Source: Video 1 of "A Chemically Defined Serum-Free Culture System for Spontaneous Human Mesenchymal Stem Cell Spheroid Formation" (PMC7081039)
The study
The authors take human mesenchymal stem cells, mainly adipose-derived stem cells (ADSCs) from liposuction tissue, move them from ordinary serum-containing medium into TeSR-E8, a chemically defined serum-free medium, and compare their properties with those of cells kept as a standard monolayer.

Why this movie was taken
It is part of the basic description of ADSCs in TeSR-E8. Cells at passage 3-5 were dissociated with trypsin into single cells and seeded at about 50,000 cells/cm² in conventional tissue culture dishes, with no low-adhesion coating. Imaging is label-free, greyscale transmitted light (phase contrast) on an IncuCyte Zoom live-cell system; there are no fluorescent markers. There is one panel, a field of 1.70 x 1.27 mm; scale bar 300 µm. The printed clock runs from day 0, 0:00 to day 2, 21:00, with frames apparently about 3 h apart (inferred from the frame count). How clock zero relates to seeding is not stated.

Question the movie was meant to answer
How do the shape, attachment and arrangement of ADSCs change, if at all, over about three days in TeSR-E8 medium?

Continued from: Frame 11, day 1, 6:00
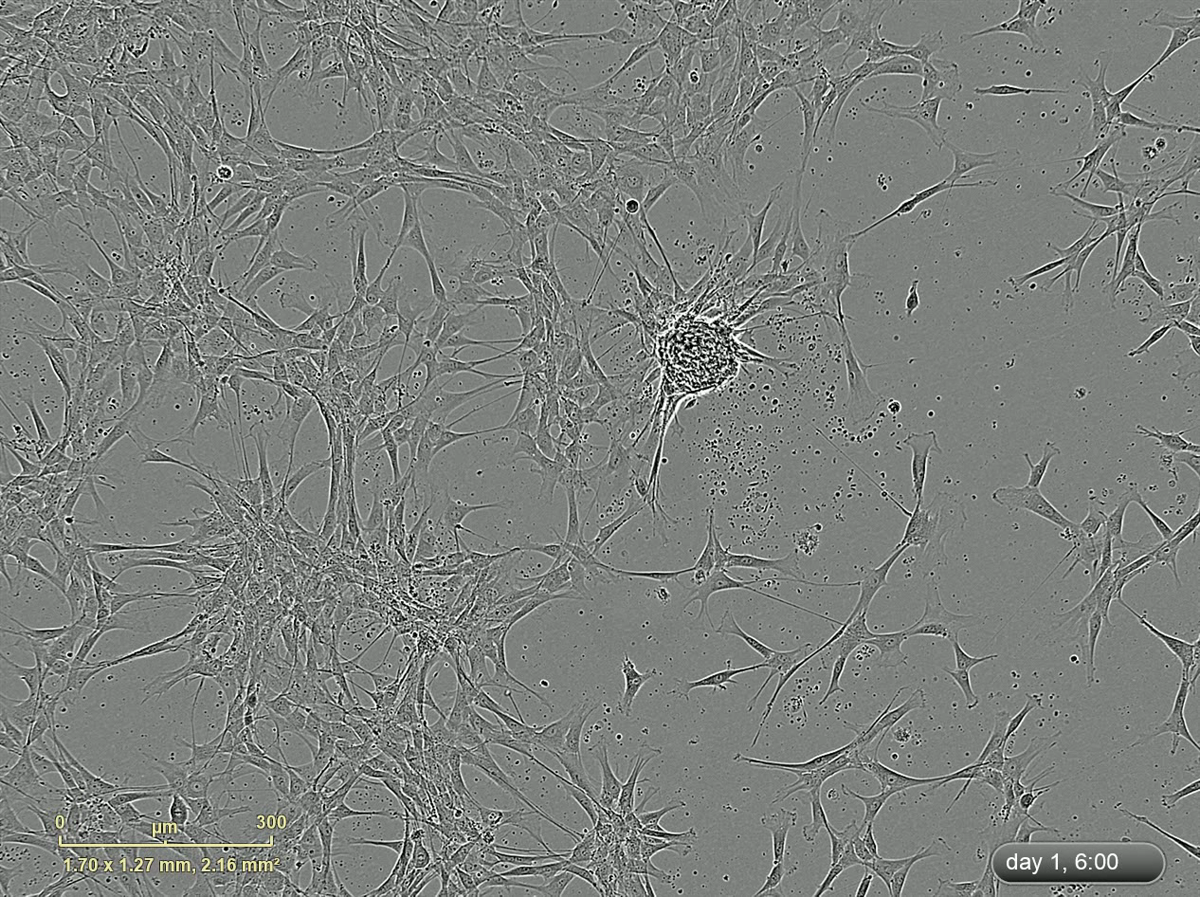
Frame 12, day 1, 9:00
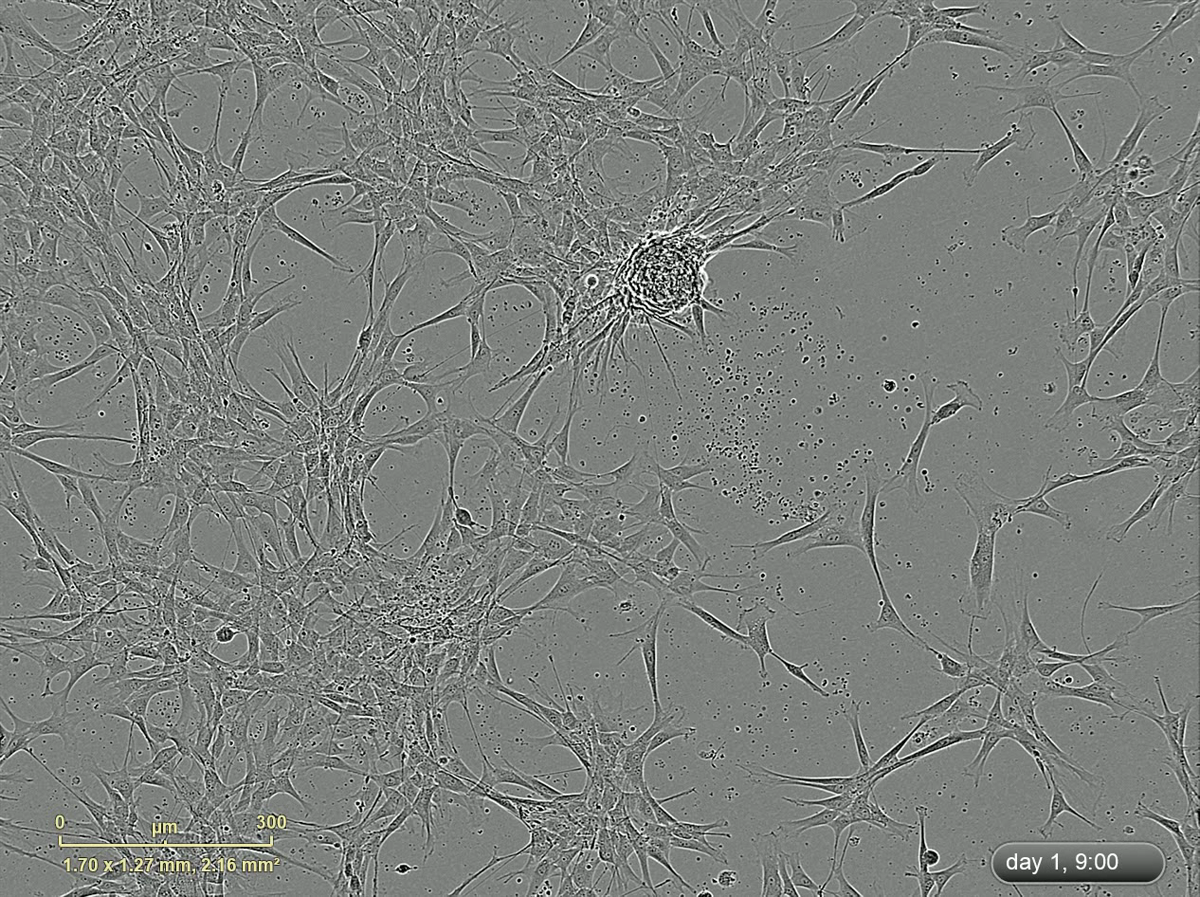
The dome keeps travelling into the meshwork at nearly the same pace, about 120 µm in three hours, and its leading side now sits within crowded, aligned ADSCs rather than at the end of bridges. It stays about as wide and as compact as before, so its cohesion and cortical tension still hold despite this broad contact. The single trailing bundle has been replaced by many short, splayed processes. They could be retraction fibres from slipping anchors or new protrusions from basal cells, so towing and crawling both remain possible. Particles remain where the dome used to sit, supporting real movement over the dish.

Below the dome, flattened ADSCs have filled much of the bare plastic beside the dense node, probably mainly by migration and spreading, while neighbouring cells arch around rounded openings, a shape expected under tension. The stellate chain did not last: its taut link to the meshwork is gone, and its outer cells now connect to a more converged star-shaped group farther out. Contacts are still being exchanged within hours.

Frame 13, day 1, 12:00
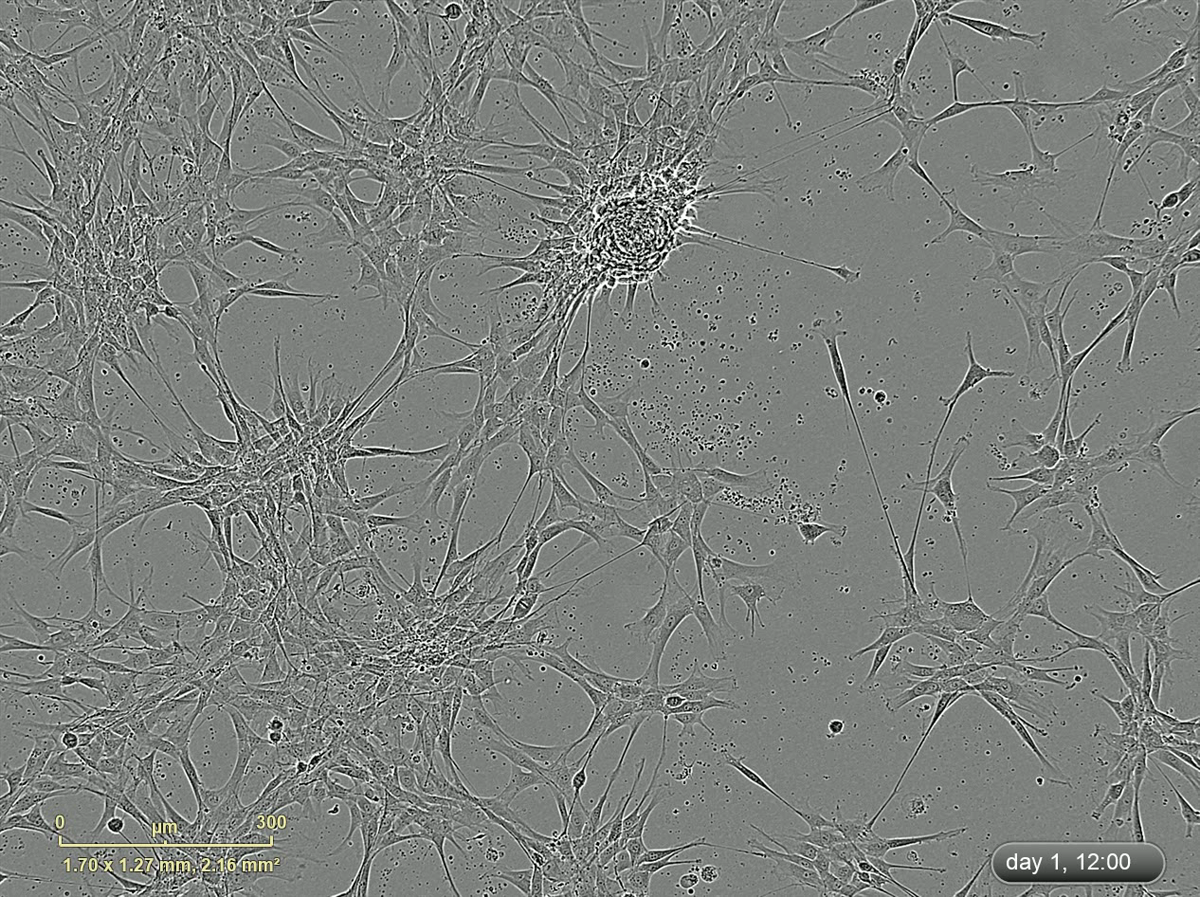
Contraction is regaining ground inside the meshwork. ADSCs that formed a fairly continuous network on the left have drawn into several crowded, star-shaped nodes joined by straighter bundles, with wider bare spaces between them. This qualifies my view that adhesion had caught up with contractility there: the spreading seems to have been a temporary phase. Many cells remain flat, so anchorage is still substantial.

The dome moved only about 70 µm, slower than in the last two intervals, while a thick, granular collar of crowded cells built up on its meshwork side. It is probably pulling neighbours inward as well as being pulled, though cells spreading from it could also thicken that collar. Aligned cords now radiate from it toward the surrounding network, and most of its splayed rear processes are gone. A new taut process more than 200 µm long reaches a small cell on the open side. More balanced pulls, or crowding ahead, could explain the slowing.

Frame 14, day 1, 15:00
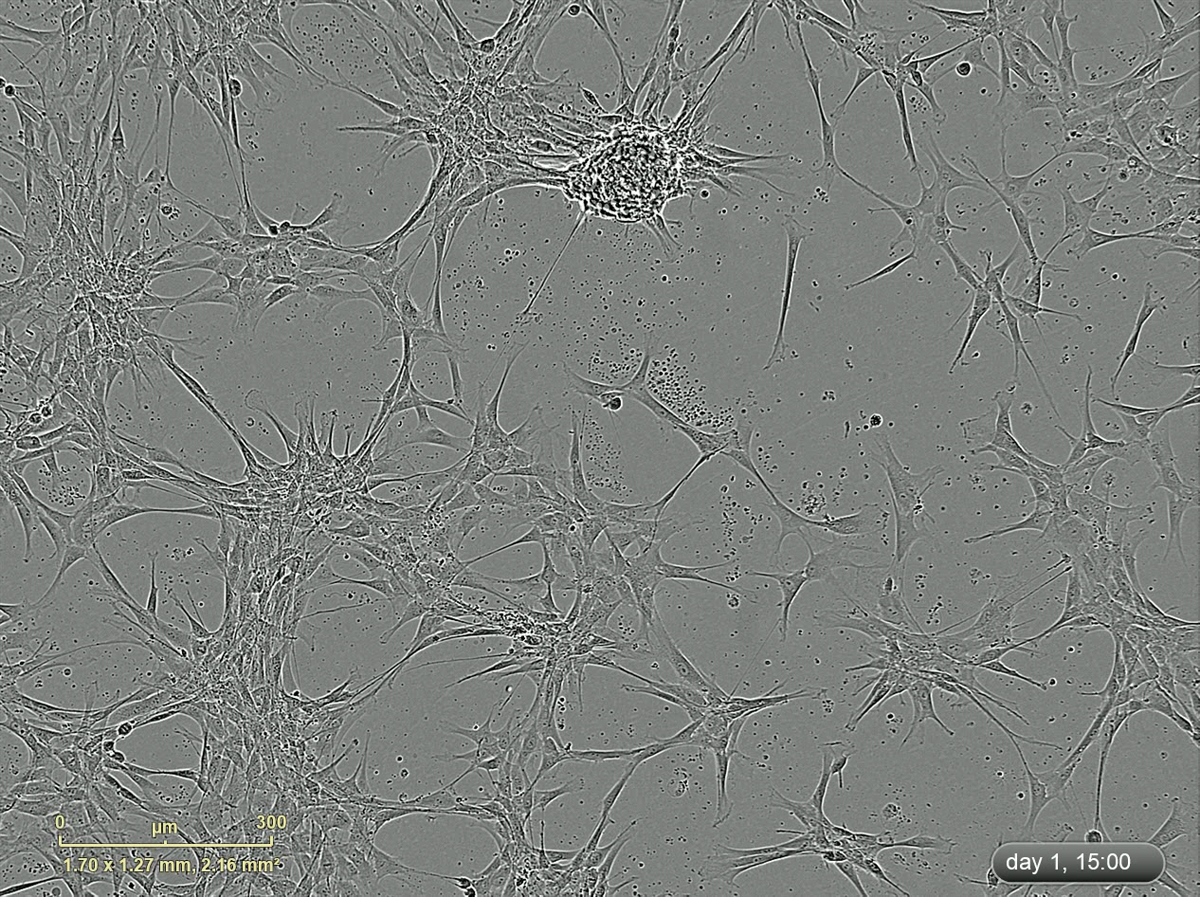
The meshwork is tearing along its bridges and recoiling to both sides. The broad cord of aligned ADSCs that joined the dome to the lower network is gone, leaving bare plastic several hundred micrometres across. On the dome's side only one taut process, about 150 µm long, trails toward the gap; on the other, cells have gathered into a spiky group. Actomyosin tension probably exceeded the strength of cell-cell or matrix contacts in the cord, though cells migrating out of it could also have thinned it.

Without that counter-pull, the dome shifted roughly 85 µm away from the gap, toward a tightened node now joined to it by straight bundles. Its compact mass is broader and the granular collar has largely disappeared, so the dome probably absorbed those neighbours, supporting inward pulling; three hours is too short for proliferation alone. Below, smaller star-shaped groups have condensed, but a long bundle still links the dome's node to the network, so separation is incomplete.

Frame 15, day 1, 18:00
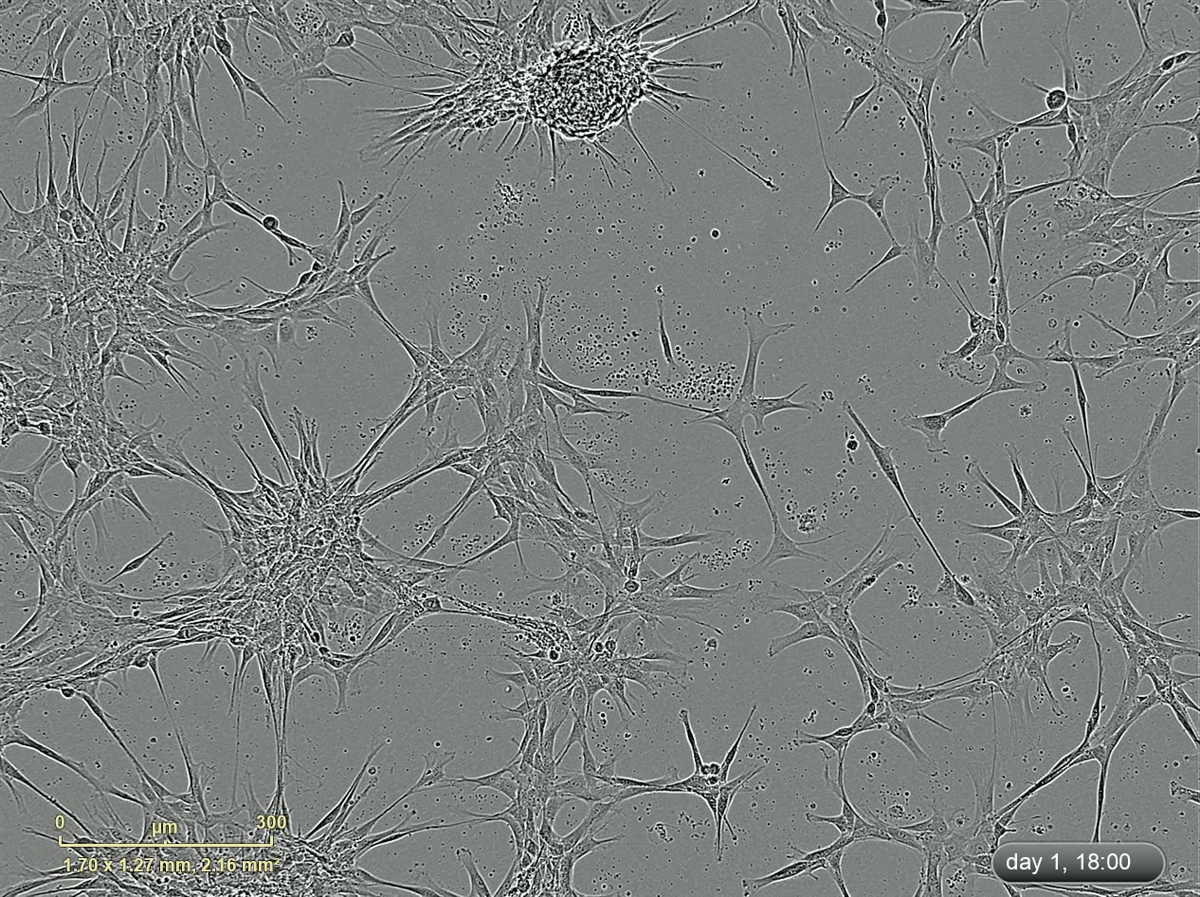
The dome has torn free of the meshwork below. The long bundle that still tied its node to the network is gone, and fine, tapering ADSC processes now point toward each other from the two sides of the gap. The dome moved about 135 µm away from the break, its fastest three-hour shift in this recent stretch. The neighbouring node has collapsed against it into a dense, splayed collar, fitting recoil of a tensioned unit after its anchor failed; crawling could contribute. Its compact mass is rounder but no wider, and new fine processes, one about 200 µm long, reach across open plastic, so anchors are already being replaced or remodelled.

The same contraction is dividing the meshwork. The broad band below its dense node has thinned to a few taut strands between two crowded stars. Between the dense node and the gap, however, flat ADSCs have advanced onto bare plastic, so spreading continues where cells are probably less tightly pulled.

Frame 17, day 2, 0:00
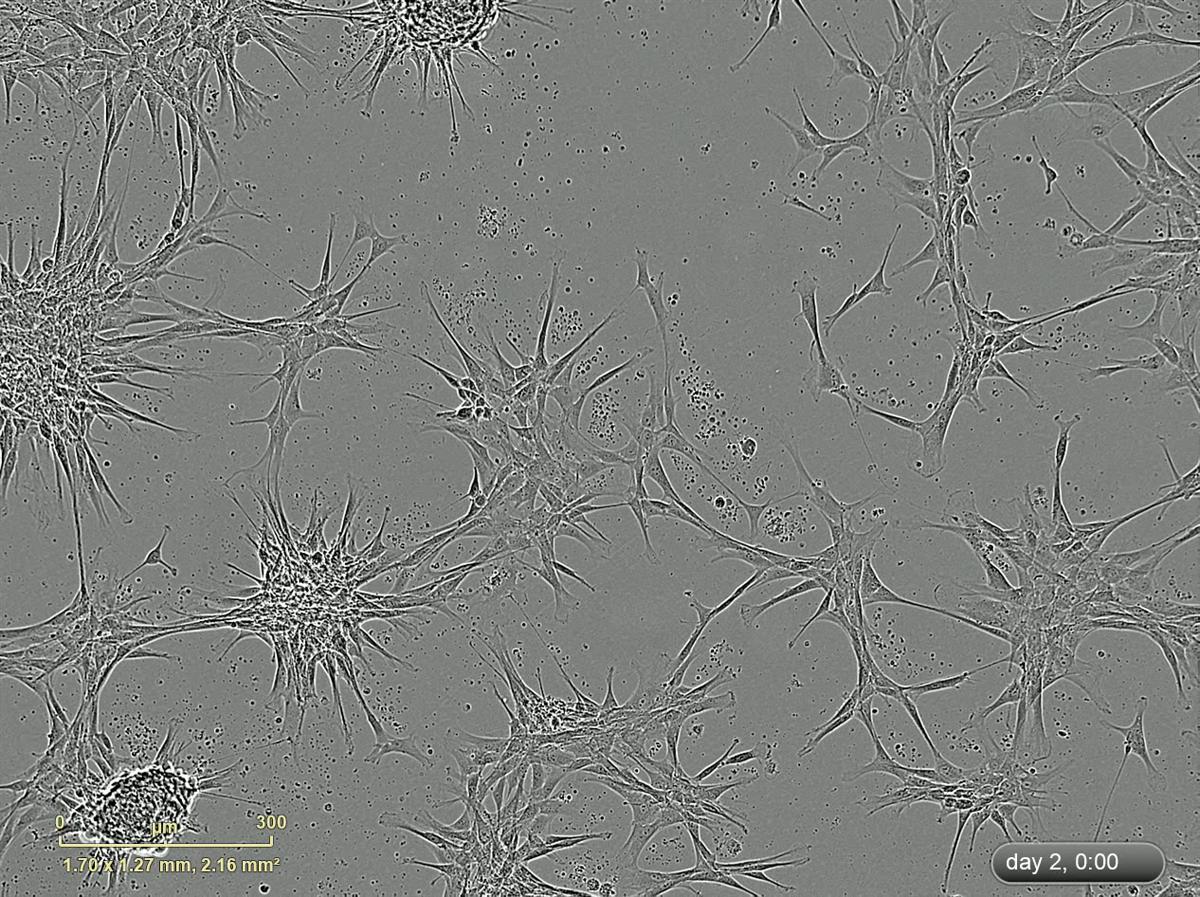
Contraction is now turning spread ADSC aggregates into domes. About two hours into the interval, the star-shaped aggregate at the lower edge still had long radial processes, but its core, cut by the field edge, was already densely packed and phase-bright. By day 2, 0:00 it had become a compact mass about 150 µm wide, had lost most of that fringe and had shifted toward cords above it. Actomyosin tension probably overcame its matrix anchors, letting cortical tension and cohesion round it up from the core outward, although some of the compaction lay outside the field and the mass may also have been towed in. This corrects my idea of two separate behaviours: spread stars and domes are probably stages of one process.

The dense node also tightened, keeping taut bundles on opposite sides but losing its thick link to the upper-left meshwork, which itself condensed. The first dome moved over 200 µm toward other meshwork ADSCs, joined to them by straight bundles, and partly left the field.

Farther right, flat cells formed a new chain across bare plastic, so spreading and relinking persist where crowding is lower.

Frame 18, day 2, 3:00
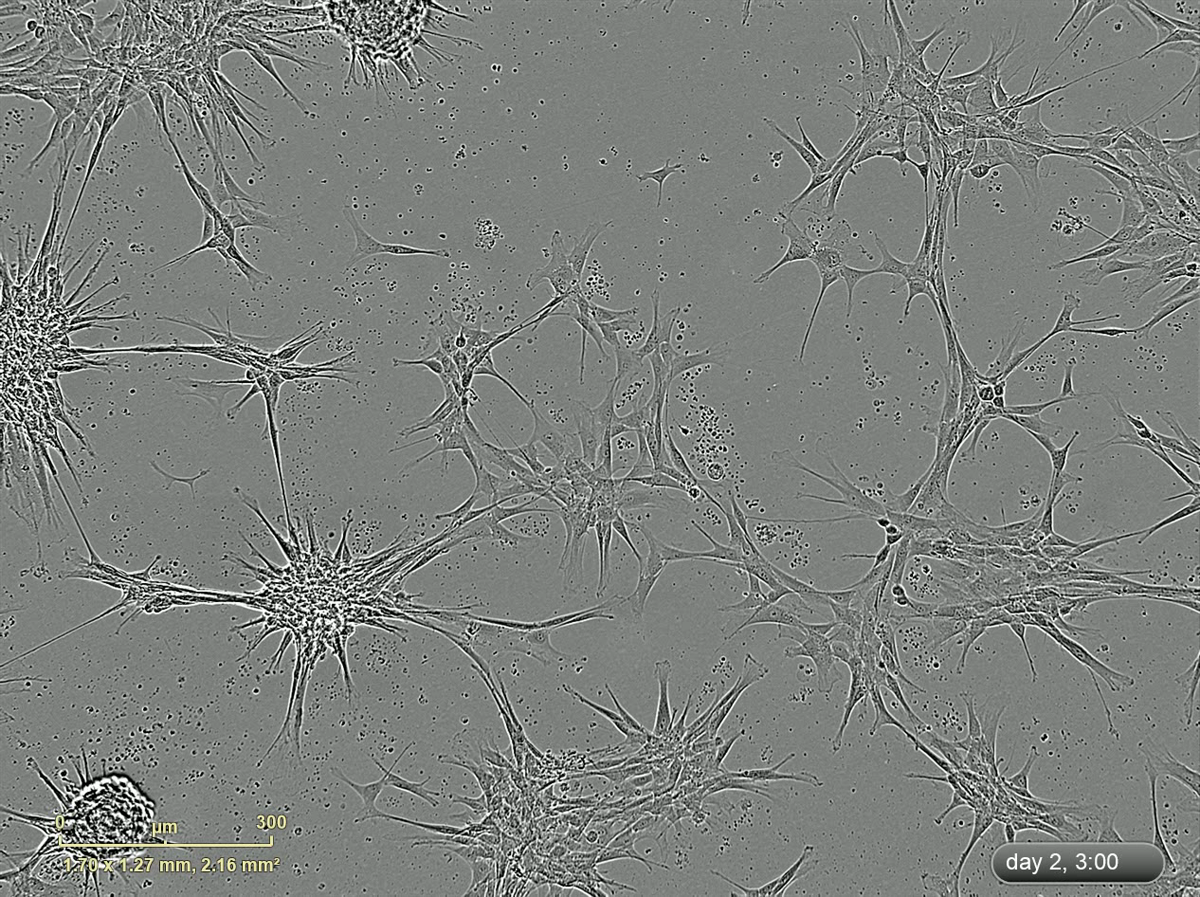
The ADSC network is pulling apart into more self-contained aggregates, and the newly rounded dome has now broken its link to the cord above. The sheet of spread cells between them is gone, leaving bare plastic. The cord has recoiled into a frayed bundle on the dense node, still held by two thin strands, while the dome shifted roughly 50 µm away and became smaller and rounder. Actomyosin tension probably exceeded the sheet's adhesion, so its cells were drawn to either side or out of the field; the dome's rounding fits cortical tension acting once that pull was lost.

The dense node has also compacted, with its upper link reduced to one taut strand, yet a new bundle joins it to the condensing aggregate below. The first dome moved about 85 µm closer to the upper-left meshwork, consistent with continued towing. Farther right, neighbouring groups have merged into a band of flat, aligned cells, so contraction there gathers cells without yet rounding them up.

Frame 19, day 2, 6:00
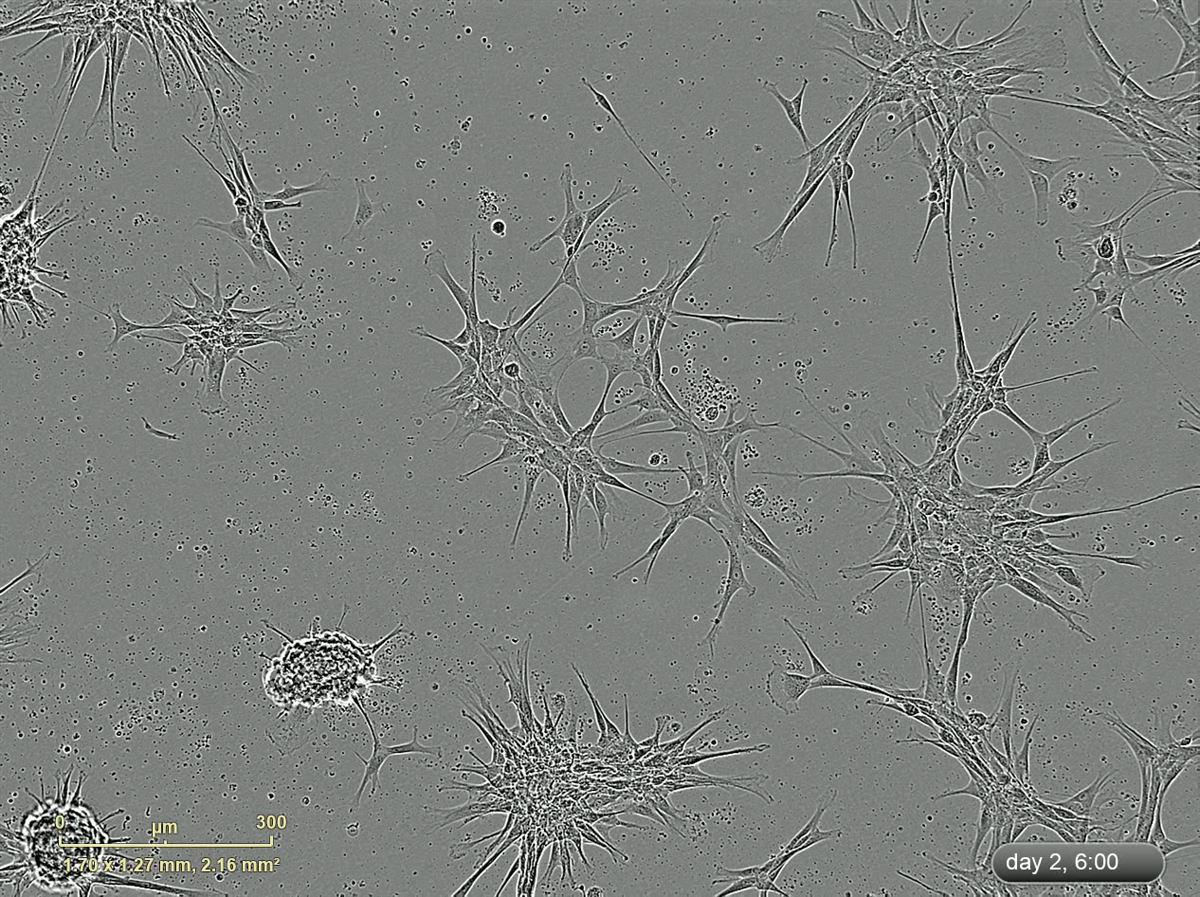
The dense ADSC node has converted from an anchored star into a compact, phase-bright dome within three hours, the clearest support yet that these are stages of one process. Its side cords, upper strand and bundle to the aggregate below are gone, and its core has shrunk from roughly 185 µm to about 160 by 105 µm while moving about 150 µm over the dish, toward the side of the lower aggregate. Actomyosin tension probably broke or reeled in the anchors, with the lower links perhaps the last to hold, and cortical tension and cohesion then rounded the mass. Its lobed outline suggests rounding is incomplete, and one taut process still reaches a stellate cell.

The small group once stretched between this node and the left-edge aggregate lost both taut bundles, keeping at most a faint thread to the latter, yet stayed a flat star, so release from tension alone does not seem to make a dome; cell number or crowding probably matters. The left-edge aggregate retracted and partly left the field but still holds a taut strand to the group above it, while the first dome is no longer in view. On the right, the flat band has gathered into a star, repeating the earlier stage.

